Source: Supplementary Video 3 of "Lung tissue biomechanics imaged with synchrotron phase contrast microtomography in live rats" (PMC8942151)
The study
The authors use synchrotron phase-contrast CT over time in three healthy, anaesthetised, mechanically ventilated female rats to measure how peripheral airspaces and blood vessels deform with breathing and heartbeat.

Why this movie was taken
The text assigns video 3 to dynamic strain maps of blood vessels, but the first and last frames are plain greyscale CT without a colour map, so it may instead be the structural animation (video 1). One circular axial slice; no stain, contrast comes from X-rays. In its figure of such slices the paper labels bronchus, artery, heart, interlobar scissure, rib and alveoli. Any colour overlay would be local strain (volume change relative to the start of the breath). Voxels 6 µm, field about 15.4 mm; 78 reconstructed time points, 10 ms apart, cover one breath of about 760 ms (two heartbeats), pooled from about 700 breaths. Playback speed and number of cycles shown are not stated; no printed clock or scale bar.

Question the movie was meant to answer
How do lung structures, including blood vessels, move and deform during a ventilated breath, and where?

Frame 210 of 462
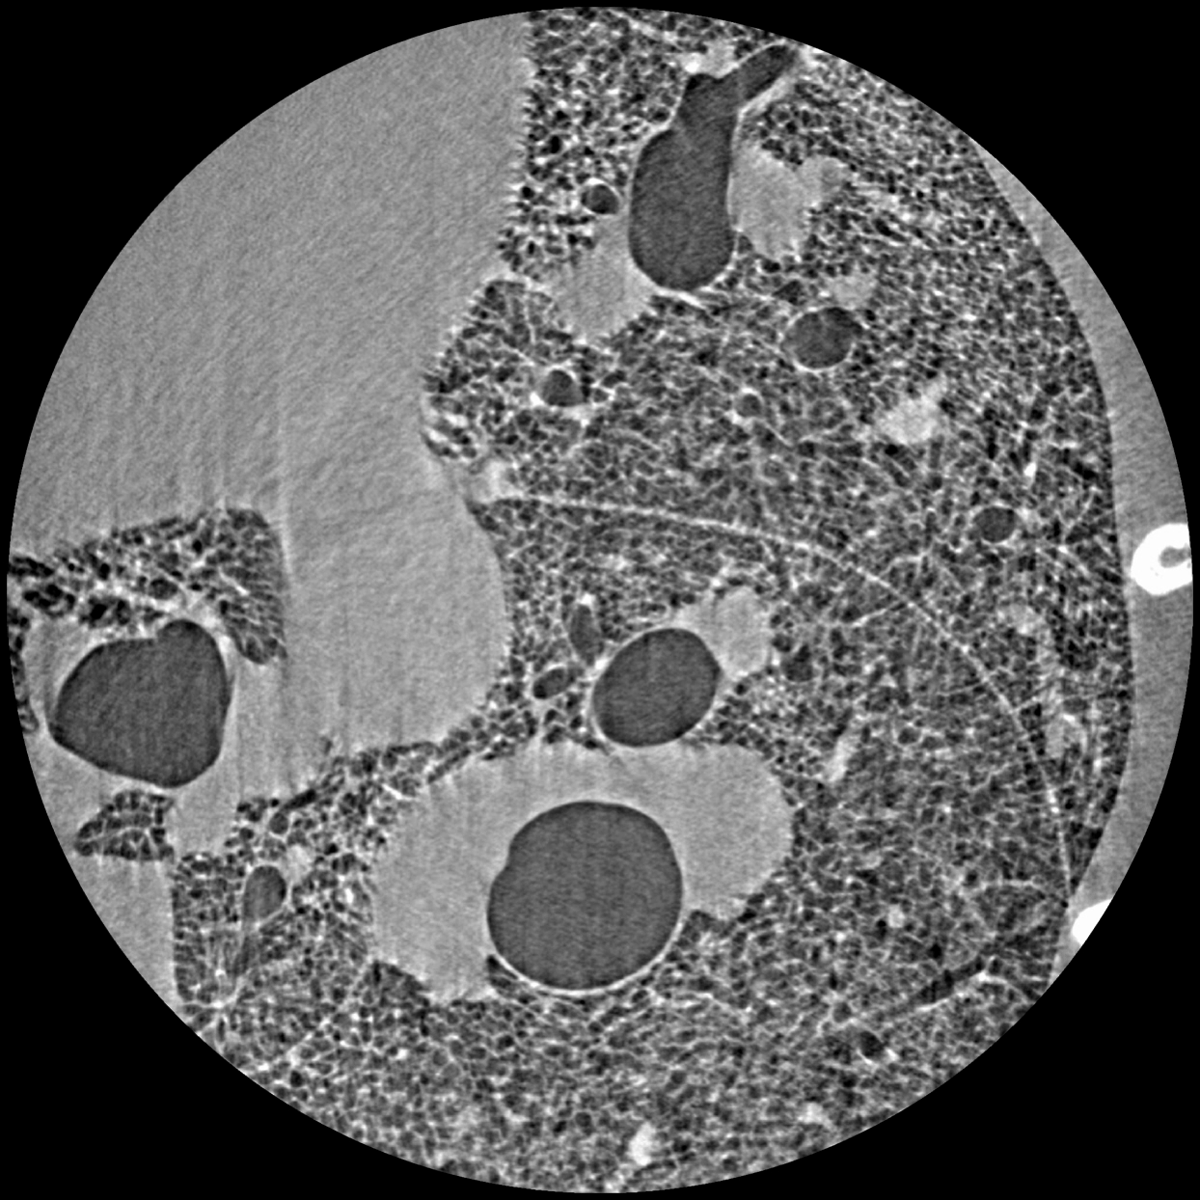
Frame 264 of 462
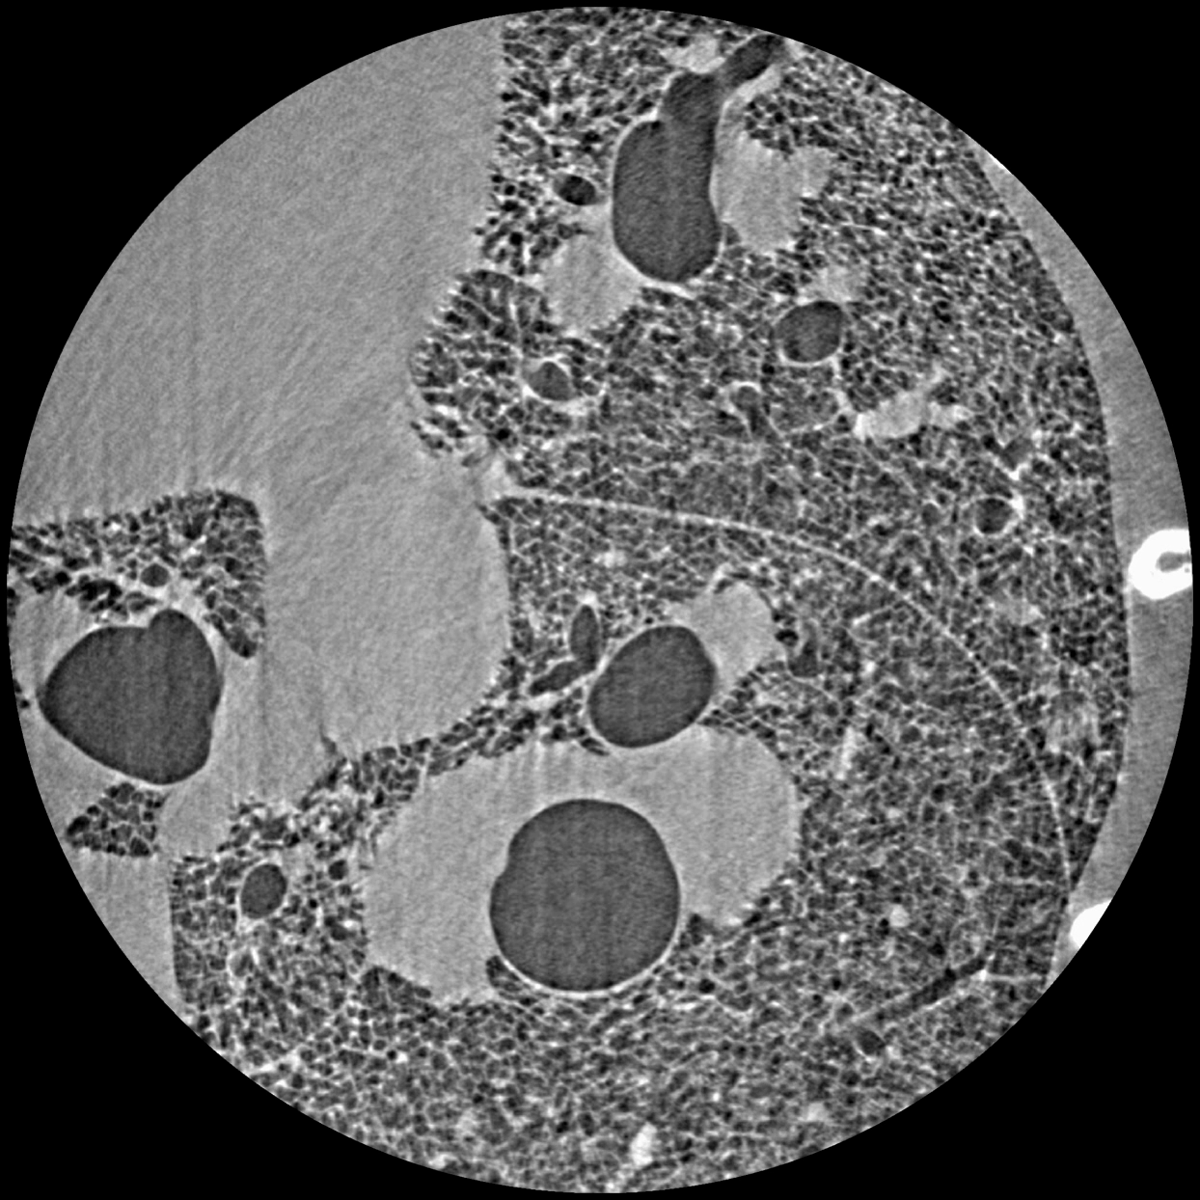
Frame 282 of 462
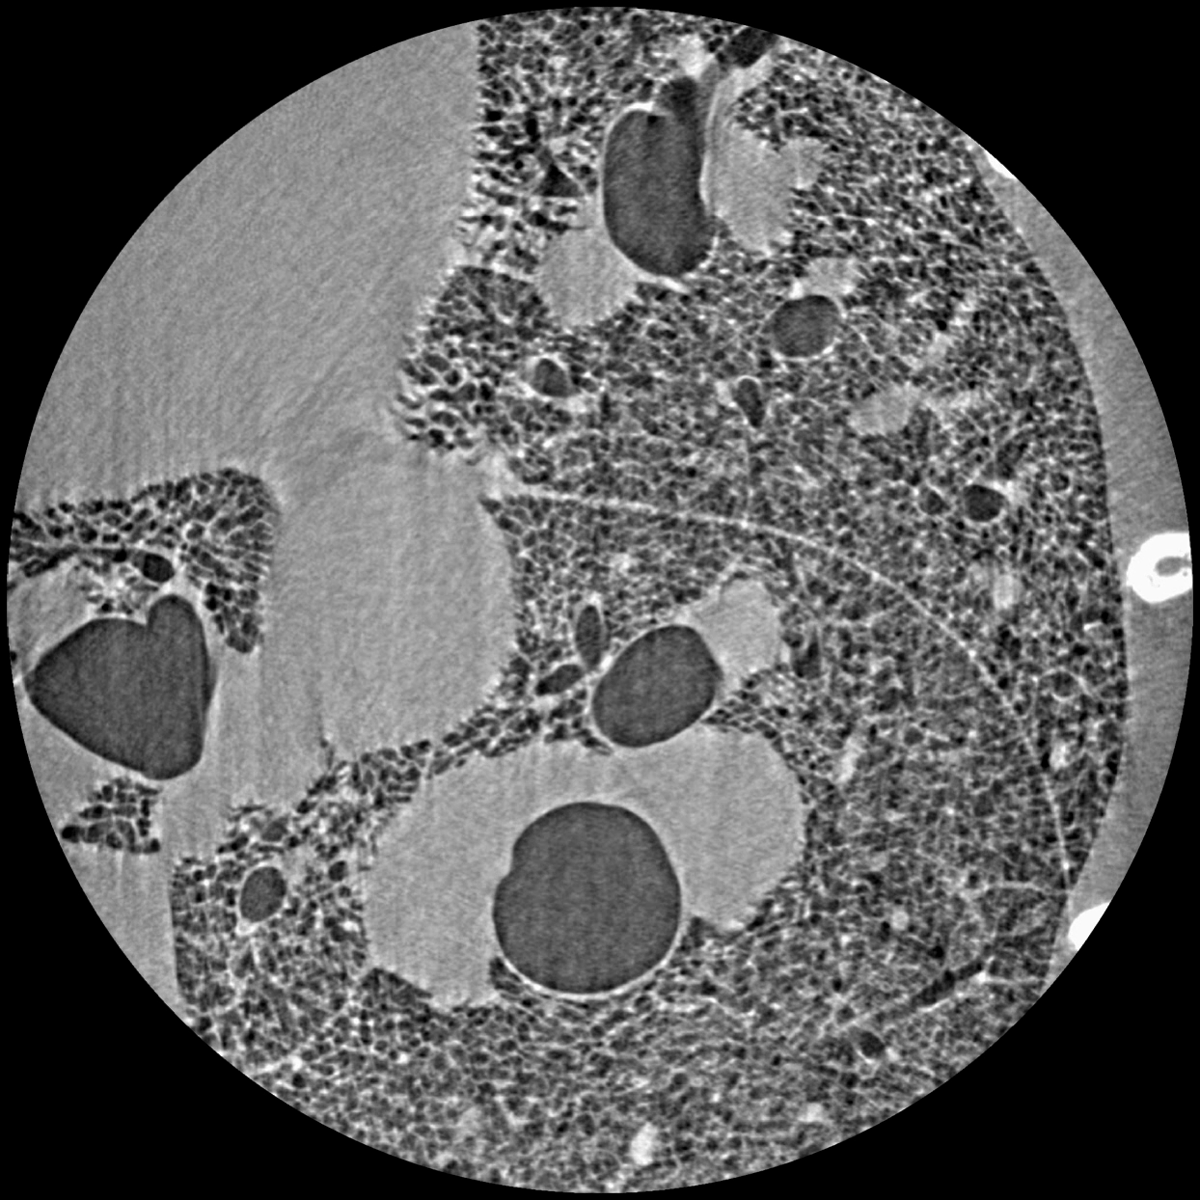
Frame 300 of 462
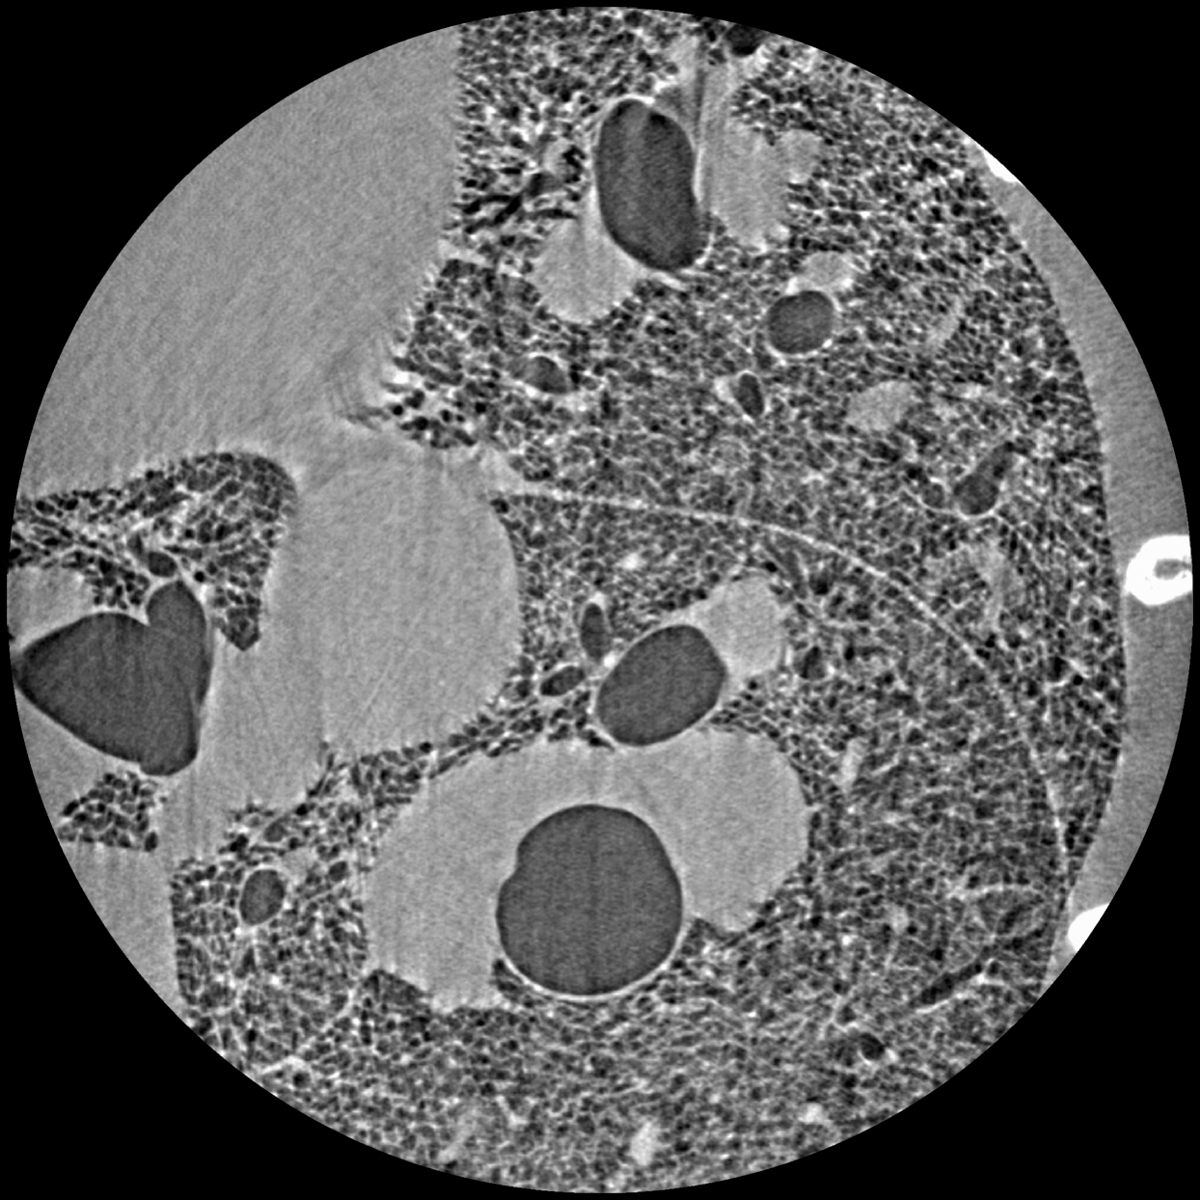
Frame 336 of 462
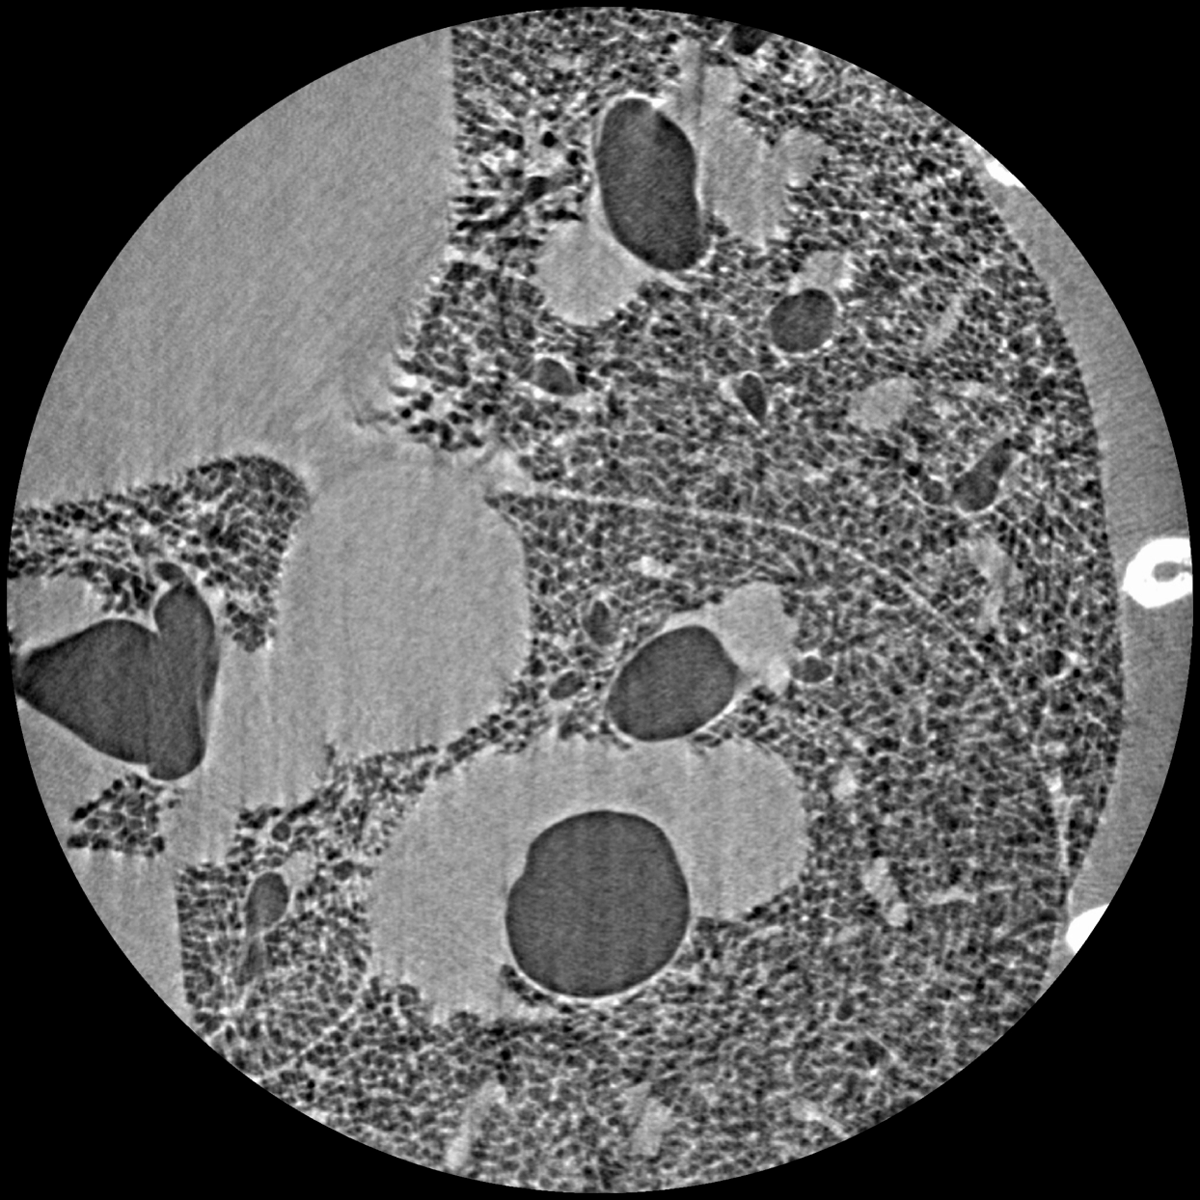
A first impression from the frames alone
The same cardiac event moves the lower lobe more when the lung is deflated than when it is inflated. Seen: the two late pushes look alike at the heart, with the rounded body narrowing and lung on the heart's other face yielding. At frames 210-237 the lower-lobe bronchus and its alveolar pattern hardly change. At 432-460 its neck opens fully into the daughter airway and new vessel levels enter, while the ribs stay near their starting positions. Established: lung tissue stiffens as it is stretched. Inference: inflation may limit how far the heart drags the lobe along the body axis, so breathing gates cardiac transmission instead of simply adding to it. Alternatives are that the tissue at the inflated level has few landmarks, or that the two beats differ in force.

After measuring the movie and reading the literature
Heartbeat shifts lung less when inflated, perhaps misleadingly
In one ventilated rat the same brief heart movement, just before each beat, shifts the lower lobe roughly half as far when the lung is inflated as when it is nearly deflated, but the difference nearly disappears once the slow drift of the inflated lung is projected forward and subtracted.

Each breath in this rat contains two heartbeats, so one cardiac movement can be compared in an inflated and a nearly deflated lung. The first reader thought inflation holds the lower lobe back.

Two limits come first. A drift correction went against a clear effect, and neither the heart's axial travel nor a second animal could be tested. Everything below is one rat and one pair of pushes.

The pushes are one heart period apart and look alike: the rounded body beside the heart narrows by 41 and 40 px. Both end just before an R wave, probably in atrial contraction (inference).

Tissue moves through the slice, so I estimated axial motion from loss of alveolar-texture correlation. The lower lobe moved 55 µm inflated and 97 µm deflated, more in 78/78 windows; the upper lobe moved 153 and 198 µm, 43/43 windows. Net signed lower-lobe motion was 34 against 75 µm, larger when deflated in 31/36 windows. So the observation is real, but it involves both lobes, and the inflated lobe is not still.

The cause is unsettled. In 32/36 windows the inflated push works against a slow drift, while in 35/36 the deflated push runs with its small one. Subtracting the drift of the last 30 ms leaves 62 against 67 µm (ratio 1.12, 27/36 windows); subtracting the earlier drift reverses it (0.94, 13/36). These corrections may be too strong: the paper's Fig 4A shows inflation peaking as the push starts, and within the lower lobe the ratio does not follow drift (rho -0.06). Tissue beside the heart also moved about 1.2-1.3 times more when deflated, so the drive may differ. Fig 4A also shows expiration still finishing, although lower-lobe texture hardly moved just before the late push (correlation 0.95). Poor landmarks are excluded, because texture was equally informative at both volumes.

The source paper notes large cardiac deformations over two beats and plots strain and volume, but does not compare the two pushes; all text and figures were read. Its other movies come from the same scan; one agrees in direction but shows no lobe difference. The nearest opened paper describes cardiac lung displacement near the heart in ventilated mice. What is new here is only an uncontrolled comparison. A drift explanation, with perhaps a modest difference in drive, is likeliest; inflation gating the heartbeat's pull remains possible but unshown. Full 3D volumes at held pressures, in several animals, would decide.

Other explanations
1. Inflation stiffens or tethers the lung and gates transmission (first reader), 0.15 as main cause. For: raw motion larger when deflated in 78/78 lower and 43/43 upper windows with equal in-plane narrowing; no drift dependence inside the lower lobe. Against: drift-corrected ratio 1.12 or 0.94; the lower-lobe ratio barely grows with distance from the fissure (1.57 to 1.71).
2. The beats differ in axial heart excursion or force, 0.15. For: tissue next to the heart also moves 1.18-1.30 times more. Against: in-plane narrowing equal (41 vs 40 px). Axial heart motion untested.
3. Ongoing expiration adds to the late push, 0.05 as main cause. For: Fig 4A shows volume still falling, from about 2% at 600 ms to about 0.5% at 720 ms, and the push has the same sense as prior drift in 35/36 windows. Against: lower-lobe texture barely moves from t62 to t69 (correlation 0.95). My earlier view that it was largely over is thus true of axial motion, not of volume.
4. Few landmarks at the inflated level: rejected; texture autocorrelation is equal (0.85 and 0.56-0.57 at 2 and 4 px).
5. Gating jitter: would smear the later push and lower its step-to-step motion, opposite to what is seen (inference).
6. Repeated frames: handled, one frame per time point.

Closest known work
Nearest opened: PMC5862895 (passages), cardiogenic lung tissue displacement in mechanically ventilated mice, localised near the heart; airway pendelluft due to the heart is reduced during ventilation. Same: heart-driven lung motion seen by synchrotron imaging, and its interaction with ventilation. Different: explained by bulk flow; passages read do not compare displacement at one cardiac phase at two inflation levels. What is left as new is only that comparison, in one rat and one pair of pushes, and it does not clearly survive drift correction.
PMC8942151 (source, fully read): same scan, strain only. 
PMC5624921 (passages): heartbeat moves mouse alveoli; images just before the R wave as the quiet phase, whereas motion occurs then in this rat; breath-hold. 
PMC6689015 (passages): no significant difference in human ventricular volumes between end-inspiration and end-expiration; heart only. 
PMC12006108 (passages): model with lung shear modulus 1400 Pa at 20 and 790 Pa at 10 cmH2O; general support for stiffening, not measured here. 
PMC13156363 (passages): review reusing the source figure. 
PMC7895928: abstract opening only, not opened.

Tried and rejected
Withdrawn: my earlier pooled estimate that about 1.6-fold remained after realistic drift correction; the per-window test gave 1.12. In-plane tracking alone: lower-lobe net shift only 1-2 px in both pushes. Heart border at y=120 and 200 unusable. Pooled hilar trajectory folds back at t73 and was not used for ratios. Upper-lobe and systole steps near the decorrelation ceiling, so ratios may be compressed and the upper lobe could not be drift-corrected; 3 of 39 lower-lobe windows failed quality limits. Systole (t2-8 vs t40-46) and relaxation (t18-24 vs t56-62) compared: relaxation gives lower lobe 60 vs 100 µm and upper 139 vs 206 µm, but the larger member coincides with expiration, as does early systole with inspiration. Ten literature searches found no direct comparison; open papers only.

